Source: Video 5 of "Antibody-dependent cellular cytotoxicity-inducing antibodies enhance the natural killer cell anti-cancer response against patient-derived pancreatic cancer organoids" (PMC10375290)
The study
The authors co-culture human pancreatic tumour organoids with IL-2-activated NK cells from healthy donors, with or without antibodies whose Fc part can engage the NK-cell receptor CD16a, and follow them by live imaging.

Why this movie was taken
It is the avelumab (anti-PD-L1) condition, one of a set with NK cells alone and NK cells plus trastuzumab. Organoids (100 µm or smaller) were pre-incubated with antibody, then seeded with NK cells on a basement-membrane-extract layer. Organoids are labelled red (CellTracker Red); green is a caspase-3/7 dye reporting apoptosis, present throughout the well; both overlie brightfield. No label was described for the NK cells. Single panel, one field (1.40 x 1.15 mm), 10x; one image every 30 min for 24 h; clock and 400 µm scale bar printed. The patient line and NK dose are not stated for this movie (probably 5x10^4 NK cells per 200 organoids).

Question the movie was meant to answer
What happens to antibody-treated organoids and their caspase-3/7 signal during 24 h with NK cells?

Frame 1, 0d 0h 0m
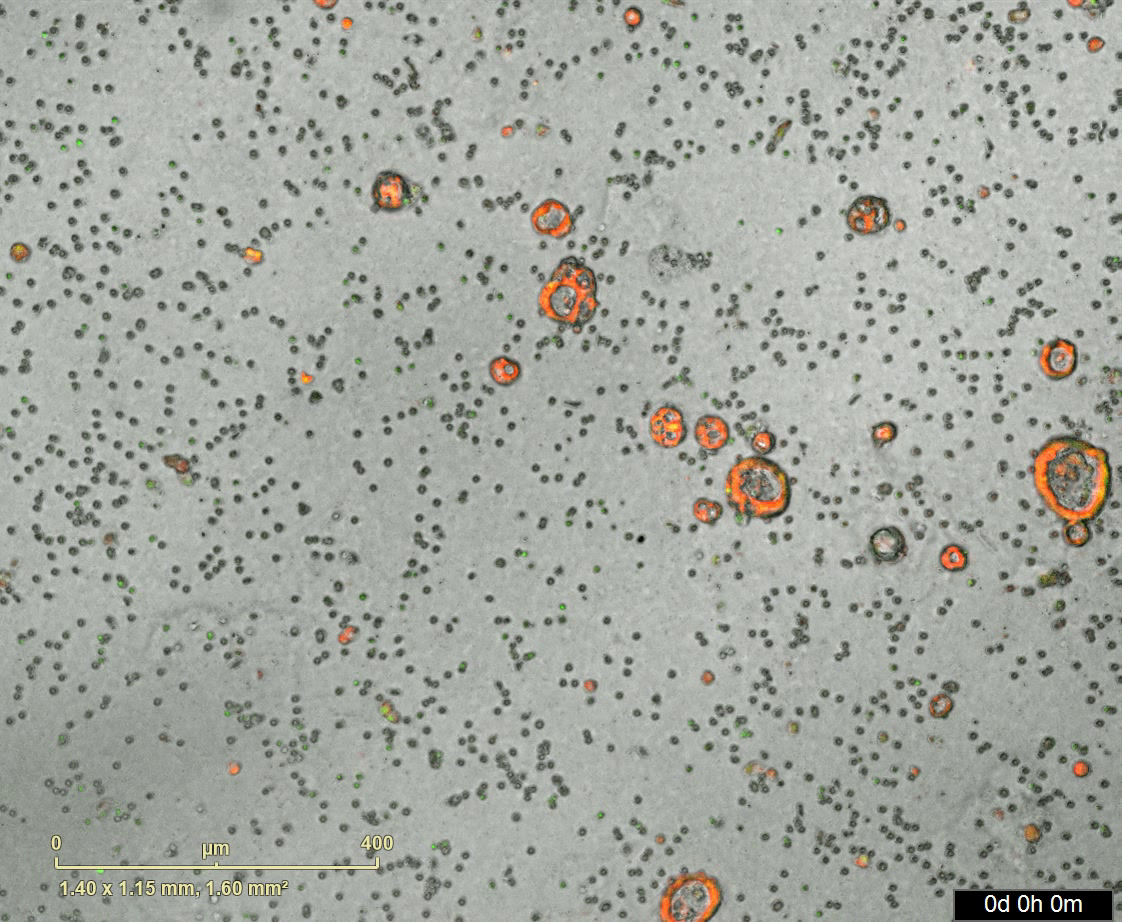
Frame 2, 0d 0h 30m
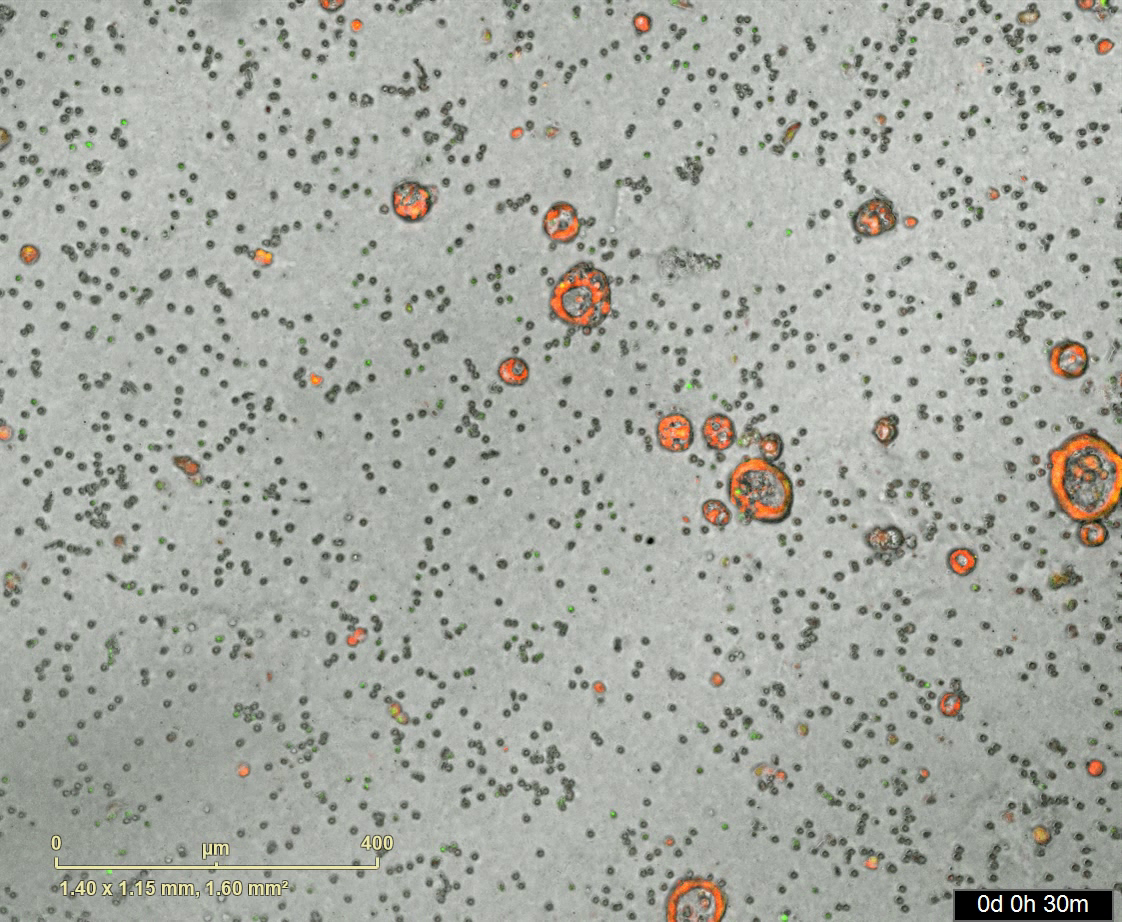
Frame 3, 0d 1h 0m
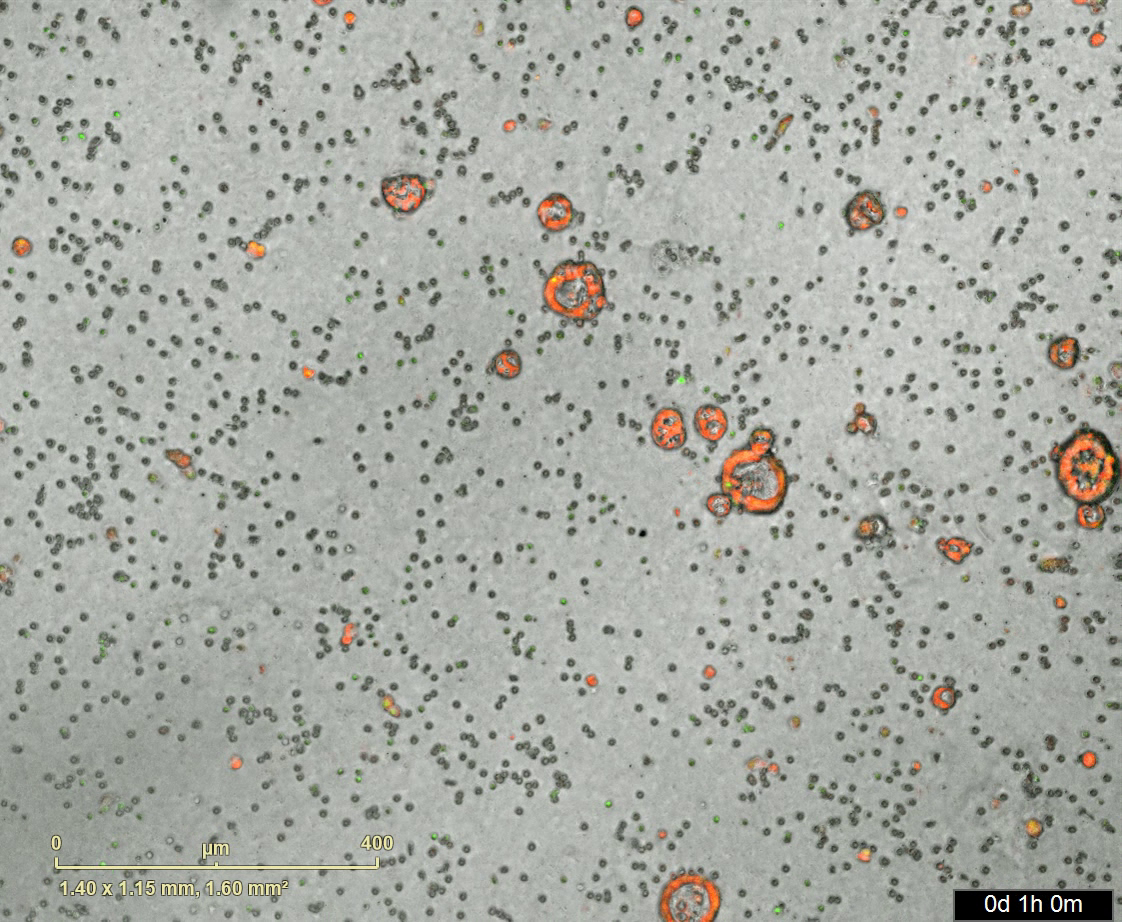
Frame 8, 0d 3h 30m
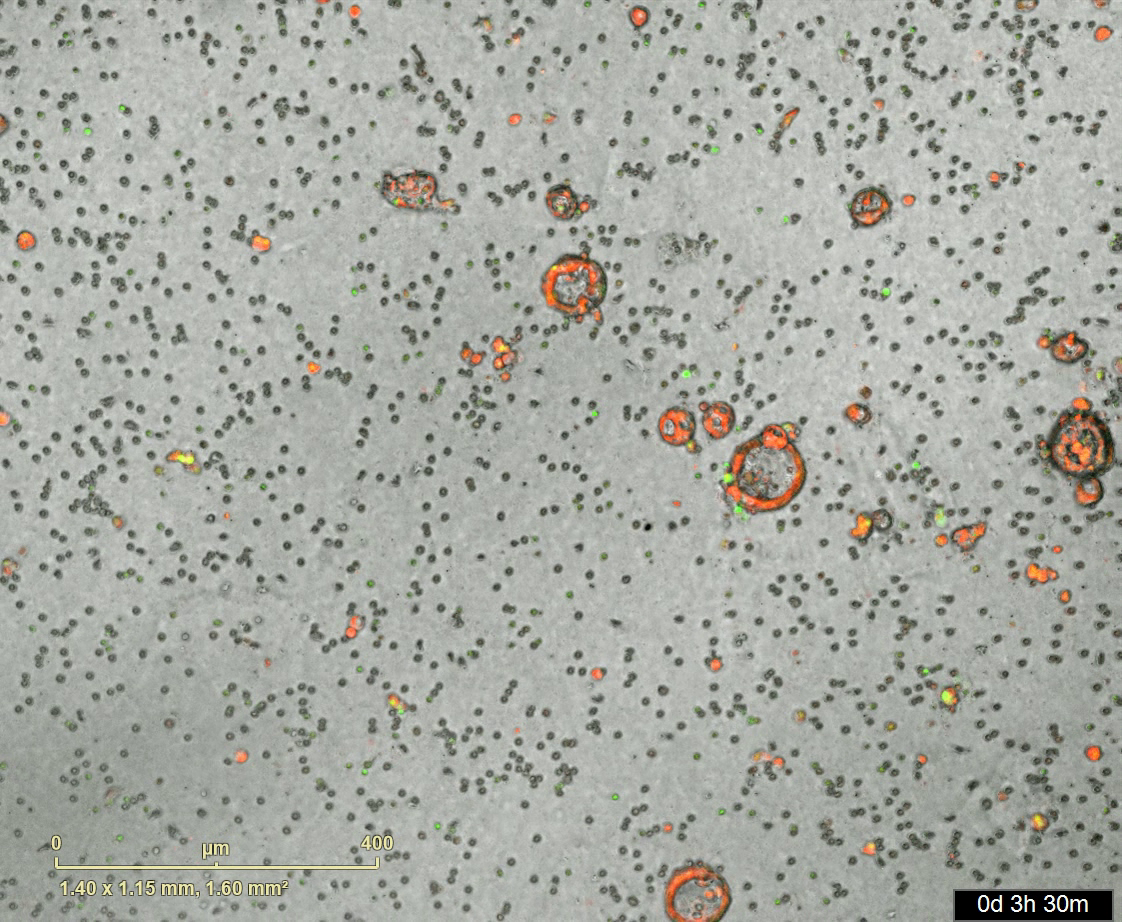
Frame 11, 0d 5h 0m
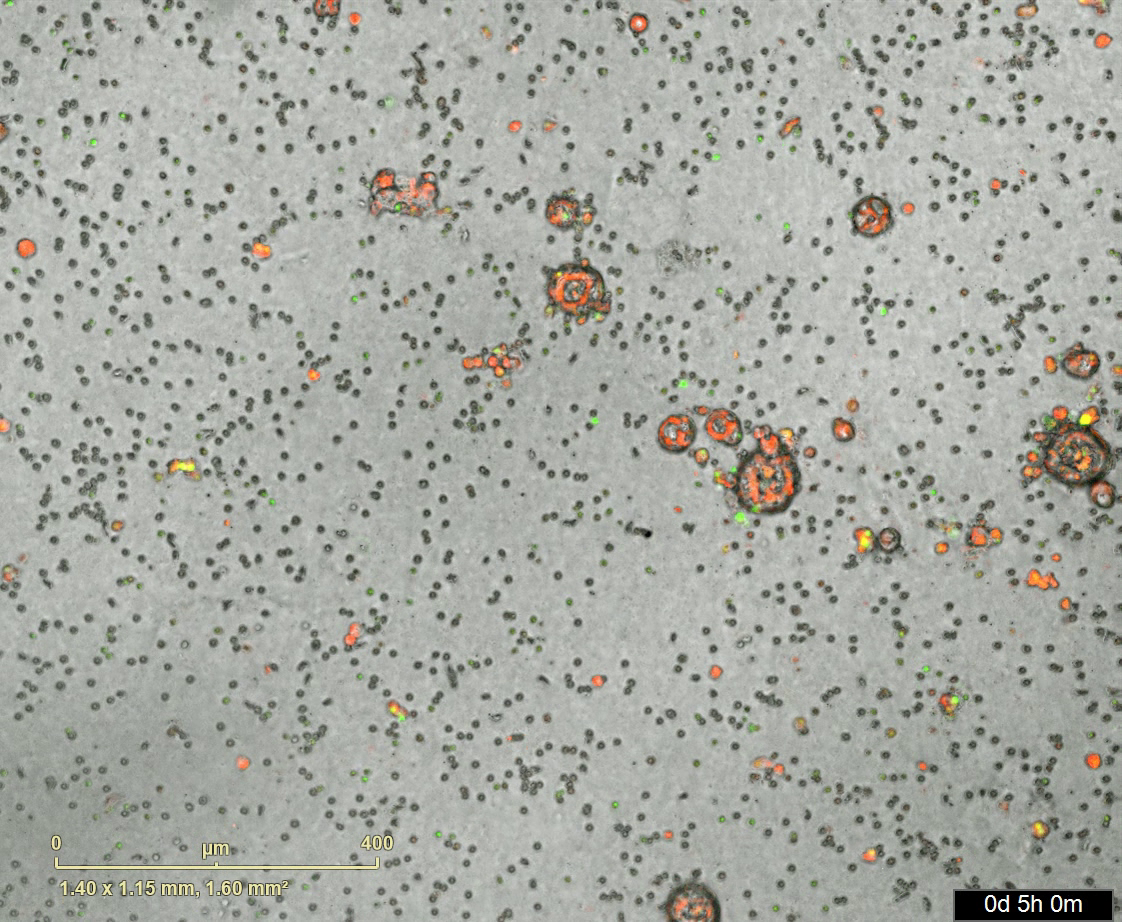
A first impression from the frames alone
A small organoid travels toward the largest cyst, which later stretches toward it along a lasting axis. Seen: the small tracker-positive organoid with its satellite cell moves roughly 50 µm toward the cyst, mostly in the first 6-8 h. A fixed debris patch and the tracker-poor vesicle below barely move, so this is not stage drift. From about 14h-14h30 the cyst changes from round to oval with its long axis pointing toward this body. The two come into contact around 16h30, the body is drawn into a spindle on the same line by 17h, and the cyst stays oval to 24h. Established: a pressurised cyst with even wall tension should be round, and contractile epithelia can deform soft matrix and draw each other together. Inference: the two may be coupled mechanically through the matrix or a thin tissue bridge, and the pull may have helped break up the smaller partner with little caspase signal. The notes treat this breakup only as lost adhesion after possible NK contact.

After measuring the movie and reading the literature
Tumour cyst stretches toward and meets a neighbour
In one pair, a tiny tumour organoid crept toward a larger hollow one and stopped, and hours later the larger one lengthened and moved across to meet it; this looks more like ordinary crawling and contact than like two organoids pulling each other through the gel, but no force was measured.

What could not be tested comes first: there are no beads, no inhibitor and no membrane label, so force is unmeasured, and the claim rests on one pair with no clear repeat in five other movies.

Within that limit the reader saw something real. A small red organoid right of the largest central cyst moves about 74 um in eight hours, bringing it from 168 to 111 um of the cyst centre. Stage jitter reaches 19 um but was removed. The cyst later becomes oval toward it and stays oval to 24 h.

Two details change. The cyst was lopsided on another axis at the start, swelled, collapsed near 5 h and refilled to a rounder shape; lengthening begins gently at about 11 h and becomes rapid at 14.5-15.5 h. And the partners do not draw together during the stretch. From 13.5 to 17 h the cyst's near pole advances 29 um and its far pole follows by 18 um, while the small organoid's near edge goes only from 105 to 103 um. Against this, the small organoid and a satellite each dip about 6 um toward the cyst at 15-16.5 h and partly return. A debris patch moves slightly away from the cyst in that period, but one patch is no strain map.

Enlarged views show a pointed process on the small organoid at 13.5 h, a pale fan on the cyst from 14.5-15 h, contact near 16-16.5 h, then a spindle that splits. Crawling, spreading and partial merging explains this most simply. The fan's identity and the cause of the split are inferred. A fine tissue bridge remains possible, and NK killing may have contributed, since attached or nearby cells turned caspase-positive hours earlier.

Elsewhere, 9 of 95 blobs moved over 10 um toward a larger neighbour and 6 of 95 away, and oval organoids ignored neighbour direction (mean 48 degrees). Both tests missed the case at issue and are weak. At least two other small neighbours join this cyst.

The source paper does not describe this pair in the passages and figures seen. It does report 2D outgrowth, and Supplementary Figure 1A shows organoids regrouping, oval at 24 h and spread with pointed edges by 48 h, which favours ordinary surface behaviour. Migration, elongation and fusion of organoids in Matrigel are published for chicken intestine (PMC6514079). What is left is one pancreatic example with an unproven mechanical angle. Beads in the gel, with and without myosin inhibition, would decide it.

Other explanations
1. Pull through the gel before contact (reader's main idea), about 10%. For: alignment, timing, the transient 6 um dips. Against: no net approach of the body; a debris patch moves away from the cyst, about 2-5 um during the stretch and about 15 um over 10-23.5 h. One patch is not a strain map, and it did drift a few px cystward before 10 h.
2. Tissue bridge under tension, about 15%. For: process at 13.5 h, fan from 15 h, spindle on contact. Against: no continuous strand resolved before about 16 h.
3. Shape set by the cyst's own attachments (organoid fused at the top, debris/NK cluster on the upper left), alignment accidental, about 5% alone, likely a contributor. For: mild lengthening at 11-14 h before the fan.
4. Drift or fitting artefact, under 2%.
Separate question, cause of breakup: NK killing cannot be excluded. Attached or nearby cells become green by about 8-10 h; body values are confounded by an attached yellow cell. The reader's mechanical-breakup idea is untested.

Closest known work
Nearest opened: PMC6514079 (passages), chicken intestinal organoids in Matrigel: about 10% migrate at 10-20 um/h, moving ones are often elongated, they bump and fuse, ROCK inhibitor prevents fusion. Same: migration, elongation, merging, speed near that range (about 9 um/h here). Different: species, tissue, embedded rather than on the surface, no NK cells. Left as new: one pancreatic example in which the larger cyst lengthens toward the smaller partner before visible contact.
Source PMC10375290 (opened): 2D outgrowth and regrouping pictured, see above.
Abstract only: PMC8358442 (ovarian spheroid coalescence), PMC10605924 (30-100 um protrusions), PMC8115695 (mammary organoids reorganising collagen).
Mammary acini interacting mechanically through collagen is recalled from memory; searches did not return it, so it is an untested lead.

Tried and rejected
Automatic blob linking, six movies: median displacement toward the nearest larger blob -1.0 to 1.4 um, but the known body is not among the tracks it reports moving more than 15 um, so it fails its positive check and the null is weak. Axis-to-nearest-neighbour angle in the other five movies: mean 48 deg over 18 entries, some repeated objects; the cyst at issue was not caught because it merges with debris, so this too is weak. Caspase in a fixed window on the body: confounded by an attached yellow cell. First crops centred on the tracker-poor vesicle; the right body was identified in checks. Patch (500,560), frames 1-17: failed registration, not used.

